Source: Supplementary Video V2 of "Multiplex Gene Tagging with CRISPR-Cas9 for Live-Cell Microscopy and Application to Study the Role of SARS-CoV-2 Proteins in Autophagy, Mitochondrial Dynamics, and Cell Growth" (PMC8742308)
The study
The authors build donor plasmids for CRISPR-Cas9 that put fluorescent tags on up to three endogenous proteins in one human cell line, so that live cells can be filmed without staining or fixation.

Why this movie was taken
To try a triple-tagged line in time-lapse drug testing. HEK293T cells carry endogenous PARP1-mTagBFP2 (blue), histone H3.3-mRuby3 (red, nucleus) and beta-tubulin-mClover3 (green, microtubules). Left panel: untreated control. Right panel: 20 nM paclitaxel, a microtubule-stabilizing drug. Live confocal imaging at 37°C and 5% CO2, one image every 10 min for 13 h; the drug was added 50 min after imaging began, although its label is on screen from the start. The printed counter runs from 0 to 78 without a unit; it is probably the image number (78 x 10 min = 13 h). No scale bar is seen in the frames supplied.

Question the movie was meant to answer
How do cells in the two panels behave over time, including those that enter division, and does the drug make a difference?

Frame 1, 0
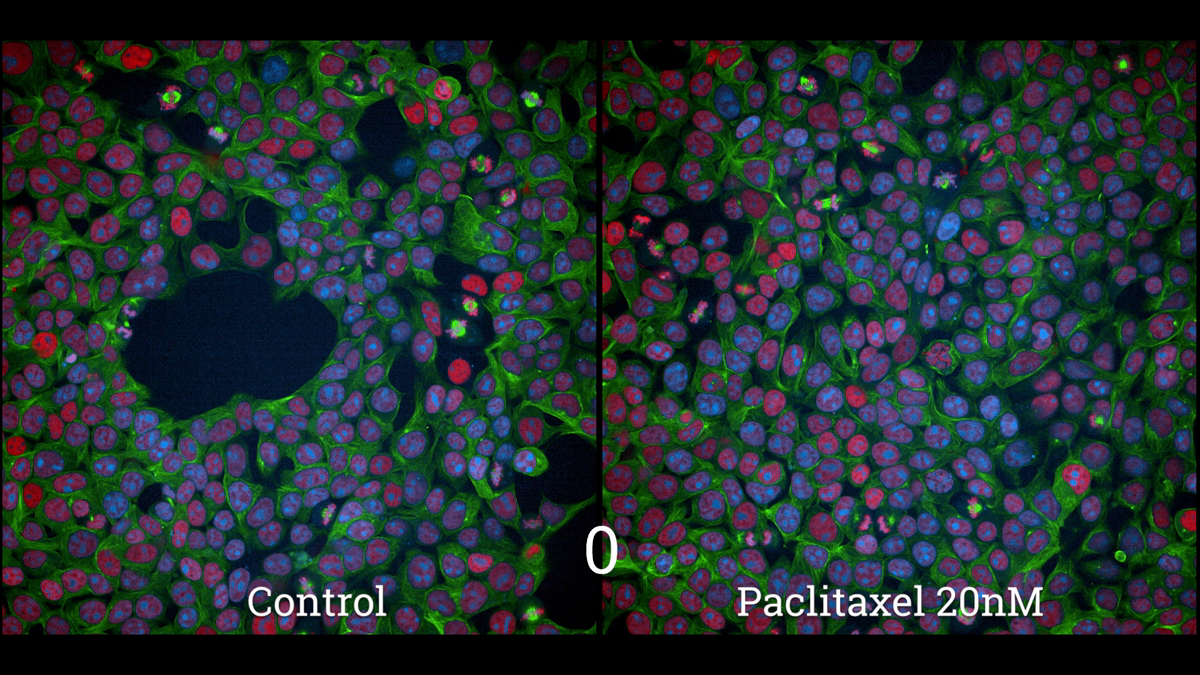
These HEK293T cells form a crowded, proliferating sheet in which three endogenous proteins report on the division cycle. Beta-tubulin shows the microtubules, which spread through the cytoplasm of most cells as a fibrous array around the nucleus. Histone H3.3 marks chromatin, and its level varies from cell to cell. PARP1, a DNA-damage sensor, fills interphase nuclei and concentrates in a few large bodies that are almost certainly nucleoli, where PARP1 is known to accumulate.

At mitosis, a cell normally rounds up and rebuilds its microtubules into a bipolar spindle. The spindle assembly checkpoint holds back anaphase until all kinetochores are properly attached, which depends on microtubules that constantly grow and shrink. Paclitaxel binds beta-tubulin within the polymer and damps that turnover, so dividing cells should be the most exposed.

The drug has not been added yet despite the label, so both panels show baseline. Both populations are cycling: scattered cells in each carry condensed chromosomes with compact, tubulin-rich spindles. In the panel awaiting drug, two cells near the bottom have already separated their chromosomes into paired anaphase sets, so division there is working. The control sheet has larger cell-free gaps, a difference in local density that precedes treatment.

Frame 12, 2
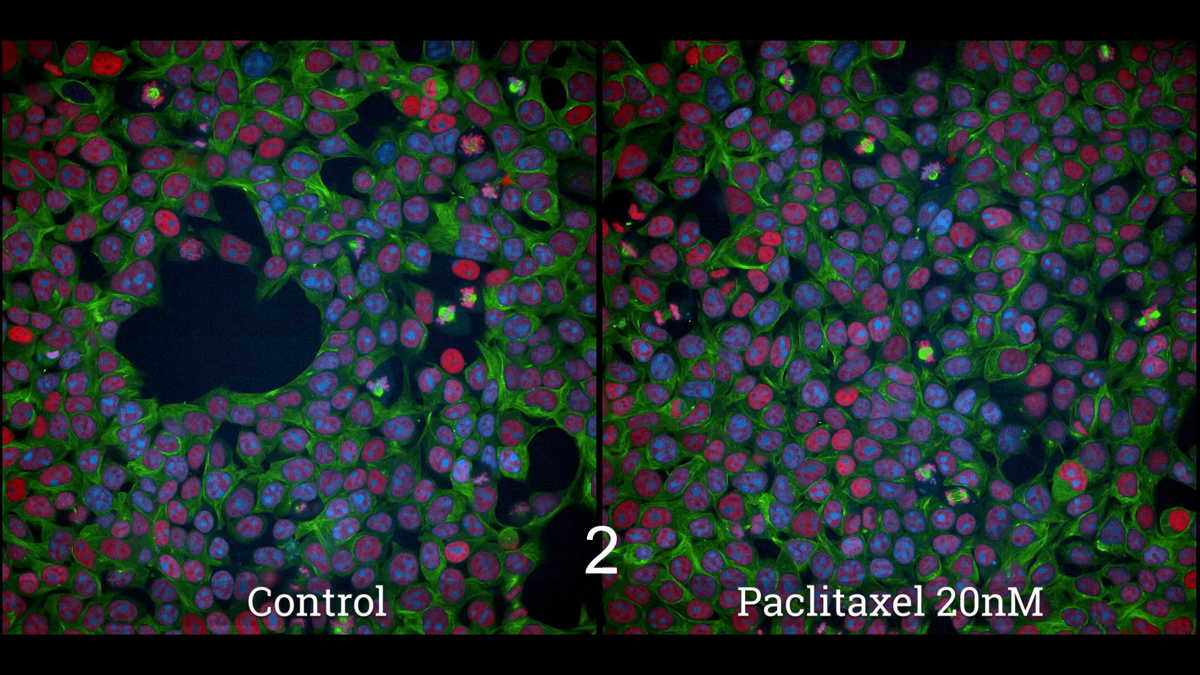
Both populations are still dividing undrugged: paclitaxel is due at about clock 5, if the counter gives image number, so this interval sets the normal pace of mitosis. In the panel awaiting drug, a cell near the middle with condensing chromatin has assembled a bipolar, tubulin-rich spindle by clock 1, as expected when cytoplasmic microtubules are replaced by short-lived spindle ones. The two anaphase cells noted earlier no longer show condensed sets, so their chromatin has probably decondensed. Near that panel's edge, a strongly H3.3-positive cell separates its chromosomes, then forms a tubulin bundle between them, probably the central spindle narrowing during cytokinesis. Anaphase and exit therefore take only one or two images here.

In the control, a cell enters prometaphase and gathers its scattered chromosomes around a tubulin focus. Two neighbouring mitotic cells stay condensed throughout, so a stay of 20 minutes alone cannot be read as arrest.

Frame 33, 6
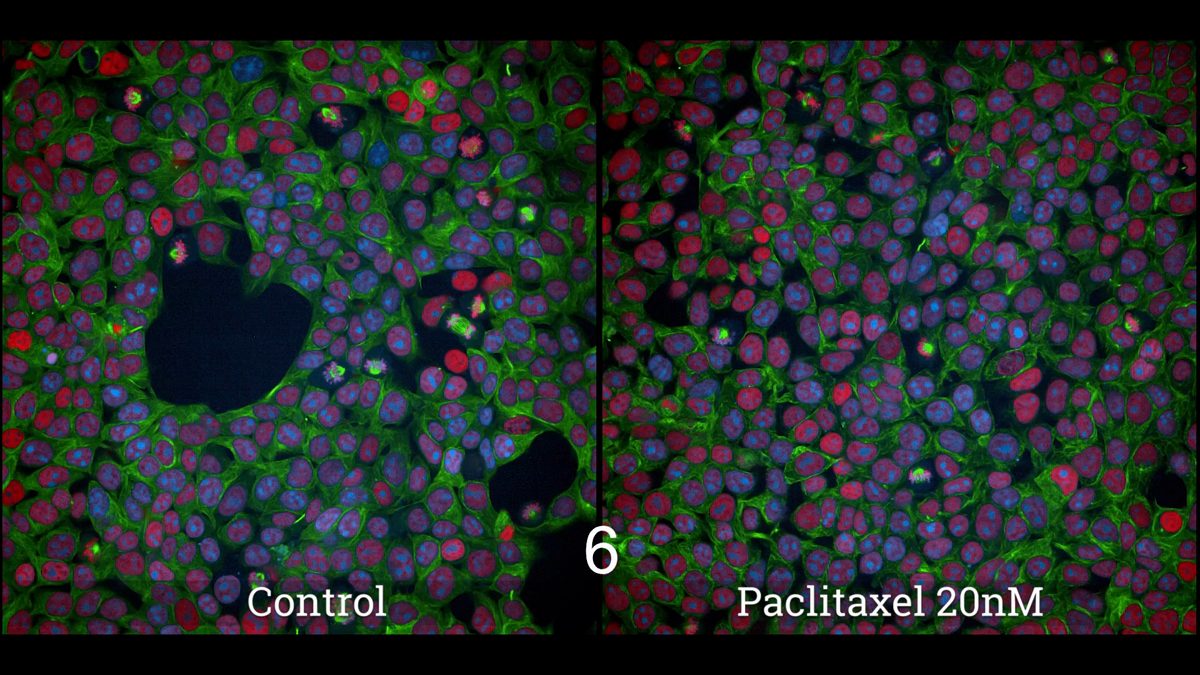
Paclitaxel enters during this interval, at about clock 5, so the current image shows only some 10 minutes of exposure and cells still enter mitosis in both panels. Near the inner edge of the treated panel, one nucleus condenses its chromatin at clock 4, has loose chromosomes at 5, and holds a compact tubulin focus among them at 6. Control cells take the same step over the same images, so early spindle assembly is not visibly blocked. Any damping of microtubule turnover should tell later, at checkpoint release.

Exit continues in the control: one spindle cell near the top has left a thin tubulin bridge, probably a midbody, and one of the two long-condensed neighbours now appears to be in anaphase. Before the drug, a treated-panel cell also reached anaphase at clock 4. Several mitotic cells there remain condensed, but so does a control cell, so this is not yet arrest.

Control cells also move into the large gap, which shrinks.

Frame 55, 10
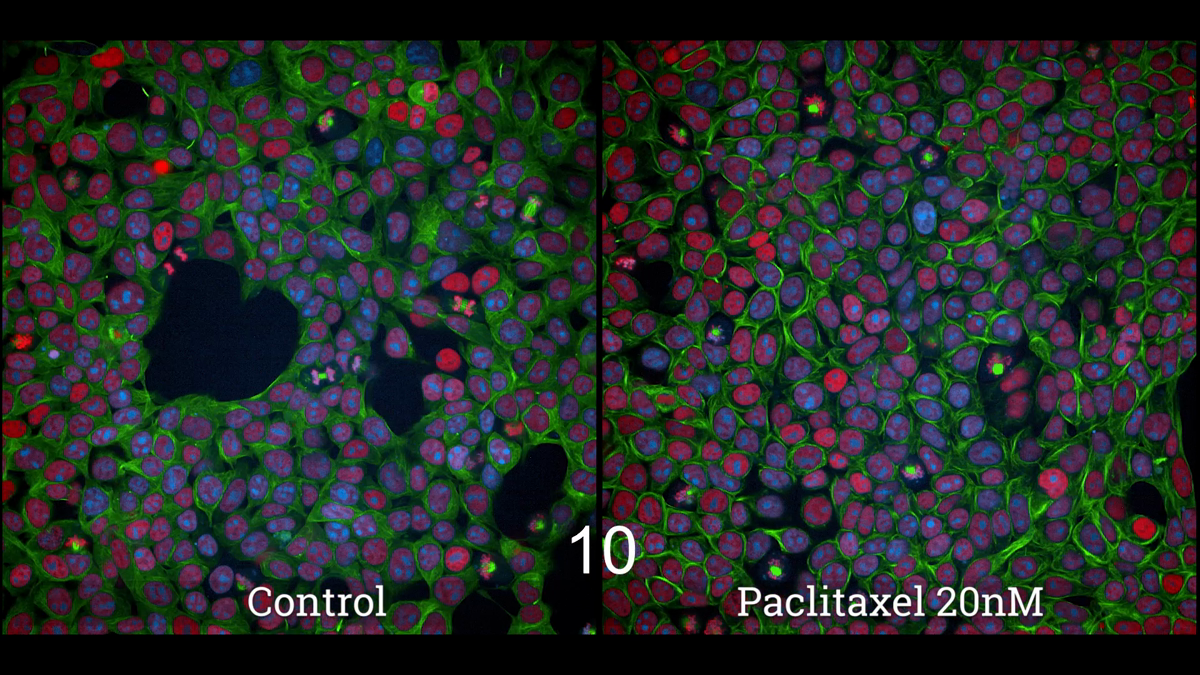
Paclitaxel is now remodelling microtubules in both interphase and mitosis. By clock 10, about 50 minutes after addition, many treated interphase cells have exchanged their fibrous tubulin network for thick bands along the cell edge, while control cells keep the finer array. The change begins by clock 6. Tubulin contrast in the treated panel rises by about 30% between 5 and 9 while H3.3 contrast stays nearly flat, so drug-stabilized polymer bundling explains it better than a focus shift.

A spindle built before the drug also fails. Low in the treated panel, a cell with aligned chromosomes on a bipolar spindle at clock 5 has its tubulin drawn into one dense mass on one side of the chromosomes by 7-10, so established alignment is lost. Other cells stay condensed around compact foci, and one enters with two foci at 7-8 but shows one by 10, from spindle collapse or rotation. A treated cell at the outer edge probably still divides around 7-8.

In the control, the anaphase cell suspected earlier leaves a tubulin bar, probably a midbody, by clock 8. Its neighbour separates by 10, as do cells beside the large gap and nearby. Checkpoint delay is plausible, but 40 minutes cannot establish arrest.

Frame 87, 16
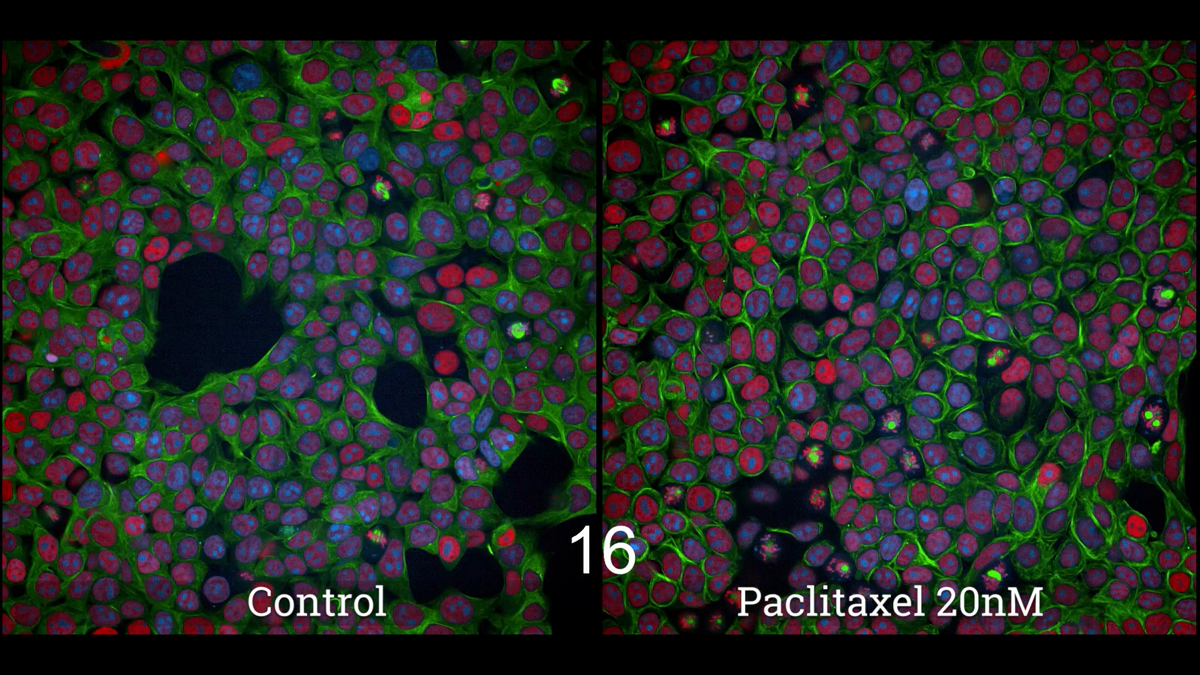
Treated cells are now accumulating in mitosis while control cells pass through it, as expected if paclitaxel keeps the spindle assembly checkpoint active. The two panels began with similar numbers of condensed or dividing cells, about 15 each; by clock 16, nearly two hours after addition, there are about 19 treated and 10 control, the treated excess lying mainly in the lower part.

At least five treated nuclei that were still condensing at clock 13 have chromosomes around bright tubulin by 14, usually in two or three foci. In several of these the foci have merged into one mass by 16, so clustering still works on stabilized polymer. A cell near the outer edge keeps separate foci, and the cell right of centre that held a single focus at clock 10 now has several, which suggests multipolar spindles, though optical sectioning could hide a bipolar arrangement. Damped turnover probably leaves attachments unstable; this is not measured here.

In the control, a prometaphase cell separates its chromosomes by clock 13 and leaves a midbody by 15. Another nucleus condenses at clock 11 and builds a bipolar spindle by 12-13, but has not divided by 16, so 40 minutes condensed remains compatible with normal mitosis.

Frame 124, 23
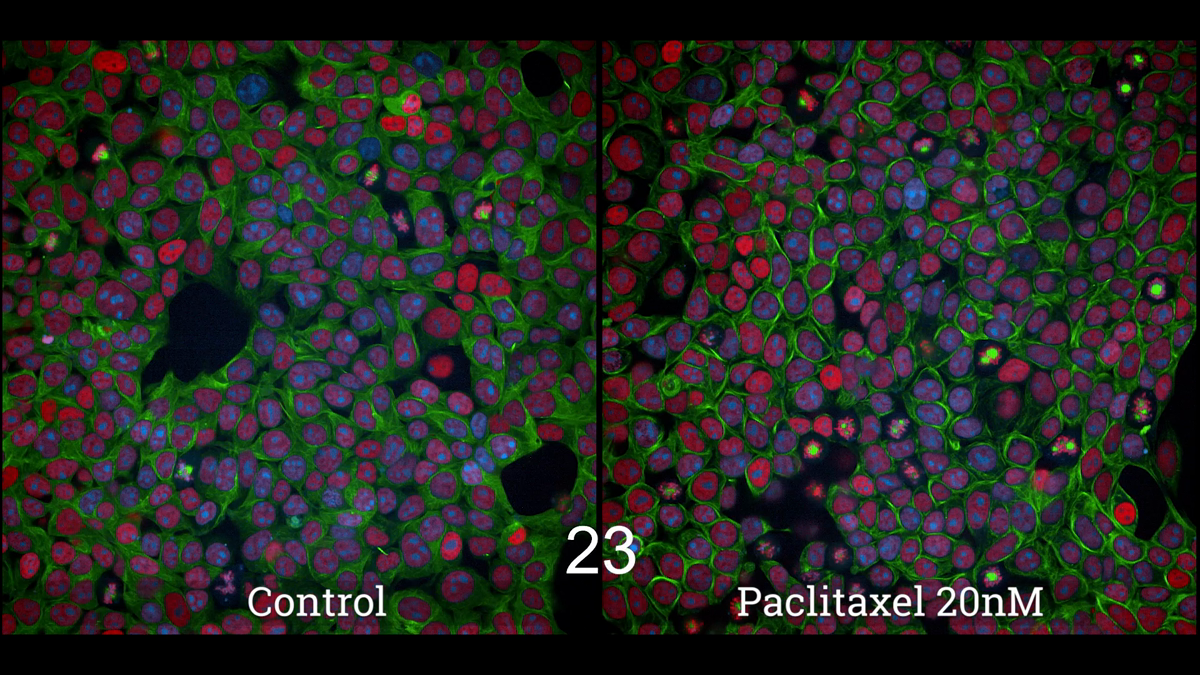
Paclitaxel now holds individual cells in mitosis well beyond the usual control pace, which makes checkpoint-dependent arrest the likely explanation. The treated cell right of centre, seen with two tubulin foci at clock 8, still has condensed chromatin around several foci at clock 23, about two and a half hours later. The multi-focus cell near the outer edge also stays condensed throughout, and the cell low in the panel that lost its aligned plate now has scattered chromosomes and small foci. Elsewhere chromosomes ring a single focus, either a monopolar-like array or a spindle seen end-on. New mitotic cells appear near the top, so entry continues, and I see no clear anaphase in this panel.

Most control spindles finish promptly. Beside the right-hand gap, a cell holding a spindle at clock 16 has separated chromosomes joined by a dumbbell-shaped tubulin bundle at 19, then a midbody at 20, while its daughter nuclei reform. A lower cell leaves metaphase between 18 and 19 and has a tubulin bridge by 23. One control cell near the upper right, however, has stayed condensed since clock 0, nearly four hours, so a long arrest can occur without drug. Control cells close the central right gap by 20, while another gap opens near the top.

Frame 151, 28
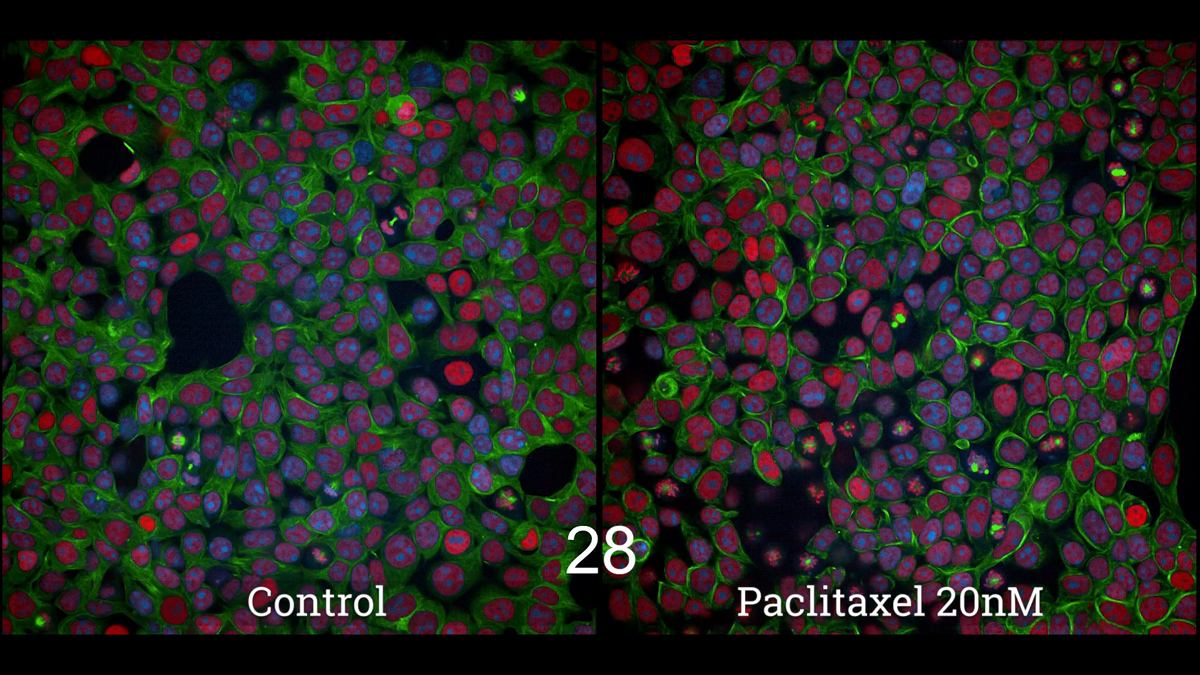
Paclitaxel delays exit from mitosis by hours but does not abolish it. Near the top of the treated panel, a cell that condensed at clock 4-5, just as the drug arrived, holds its chromosomes until 25, pulls them into separate, uneven sets at 26-27 and has re-forming nuclei at 28, about 3.7 hours after entry. Farther toward the middle, a cell condensed since clock 0 shifts its chromosomes to one side at 27 and shows two masses at 28. Anaphase is therefore still possible on drug-treated spindles, probably once enough attachments quiet the checkpoint. In other cell lines, low-nanomolar paclitaxel likewise lets cells divide on spindles that are at least transiently multipolar [PMC10602348].

The arrested pool still grows because entry outpaces these exits. Near the inner edge, a nucleus with finely condensing chromatin at clock 24 becomes chromosomes around a dense tubulin mass by 25 and remains so at 28; a neighbour below it stays condensed, and other cells enter at 26-27. The cell right of centre followed since clock 8 is still condensed more than three hours later.

A control cell near the top left separates its chromosomes around clock 26 and leaves a thin bridge by 28; another, in prometaphase at 23, reaches anaphase at 28. Beside the right-hand gap, a control cell condenses at 27 and has tubulin foci at 28.

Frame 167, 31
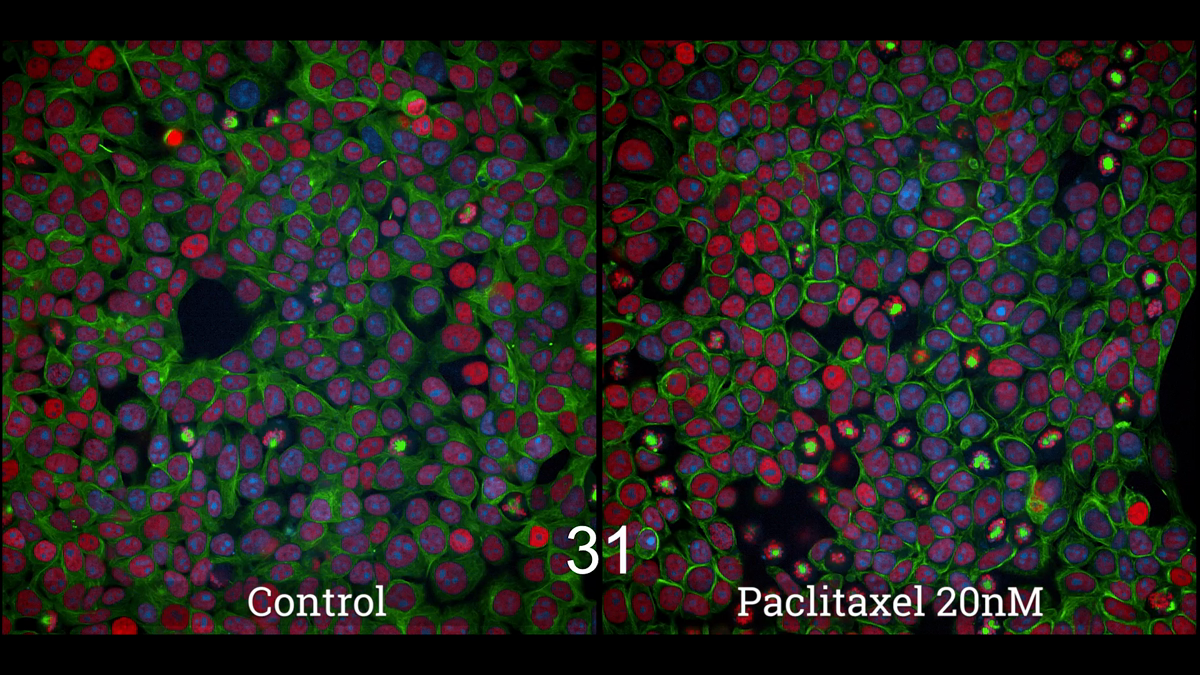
The two treated cells that separated their chromosomes now finish dividing, while most of their condensed neighbours hold. The first has lobed daughter nuclei joined by a thin tubulin bridge at 30-31. In the second, one daughter decondenses into a ring-shaped nucleus around a small tubulin spot by 30, and a bridge appears by 31. Lobed and ring-shaped nuclei are what one would expect if chromosomes re-formed an envelope while still spread around disordered tubulin, so exit under paclitaxel is probably inaccurate as well as late.

Near the outer margin, a nucleus condensing its chromatin at 30 has loose chromosomes at 31, so entry continues. Near the inner edge two cells stay condensed, and the upper one's tubulin mass becomes denser and surrounded by chromosomes, although focus may affect its brightness.

Control cells turn over: the cell near the top right with a tubulin focus at 28 has an elongated spindle at 30 and probably a thin bridge by 31, while new mitotic cells appear at the upper left by 30. The control cell beside the right-hand gap, however, shows several tubulin foci at 30 and Y-shaped chromosomes at 31, possibly a tripolar spindle. Multiple foci alone therefore do not prove a drug effect; prolonged condensation is stronger evidence. Control gaps continue to close.

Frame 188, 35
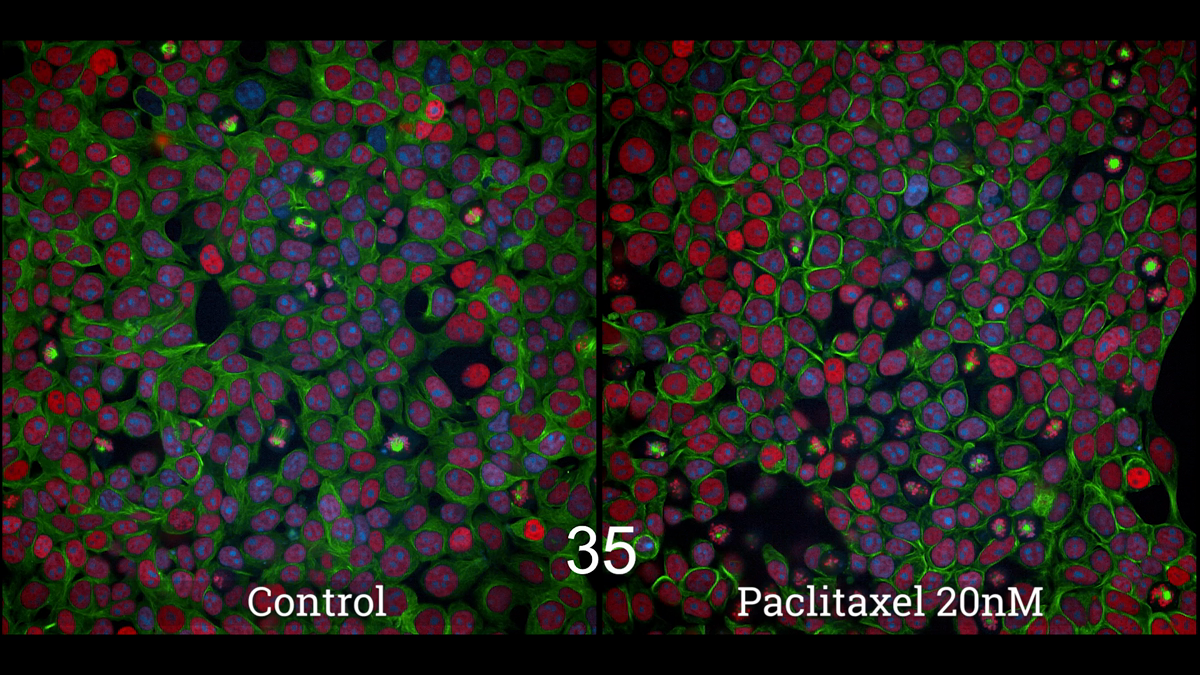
Most paclitaxel-treated cells remain held in mitosis five hours after addition. The daughters of the second early divider are still joined by a thin tubulin bridge at 32, but I see no new anaphase among those that can be followed. In the lower right of their sheet, at least six cells keep condensed chromosomes throughout. One aligns them into a rough plate around clock 32-33, but by 35 they lie in an uneven cluster without having separated, so some alignment is possible without immediate release, as expected if attachments stay too unstable to silence the checkpoint. Several arrested cells have dimmer tubulin masses by 35. Spindle polymer may be reorganizing, but rounded cells shifting out of the optical section could look the same. In all, about 32 treated cells are now condensed or dividing, against about 14 in the control.

Control cells still finish. A cell near the middle, condensed at 31, gathers tubulin at 33 and appears to have two chromosome sets by 35; a strongly H3.3-positive cell at the left edge also shows paired anaphase sets. Above the middle, a spindle visible at 33 is clearly bipolar by 35. The large control gap narrows, but the right-hand one widens, so the sheet is shifting rather than simply filling.

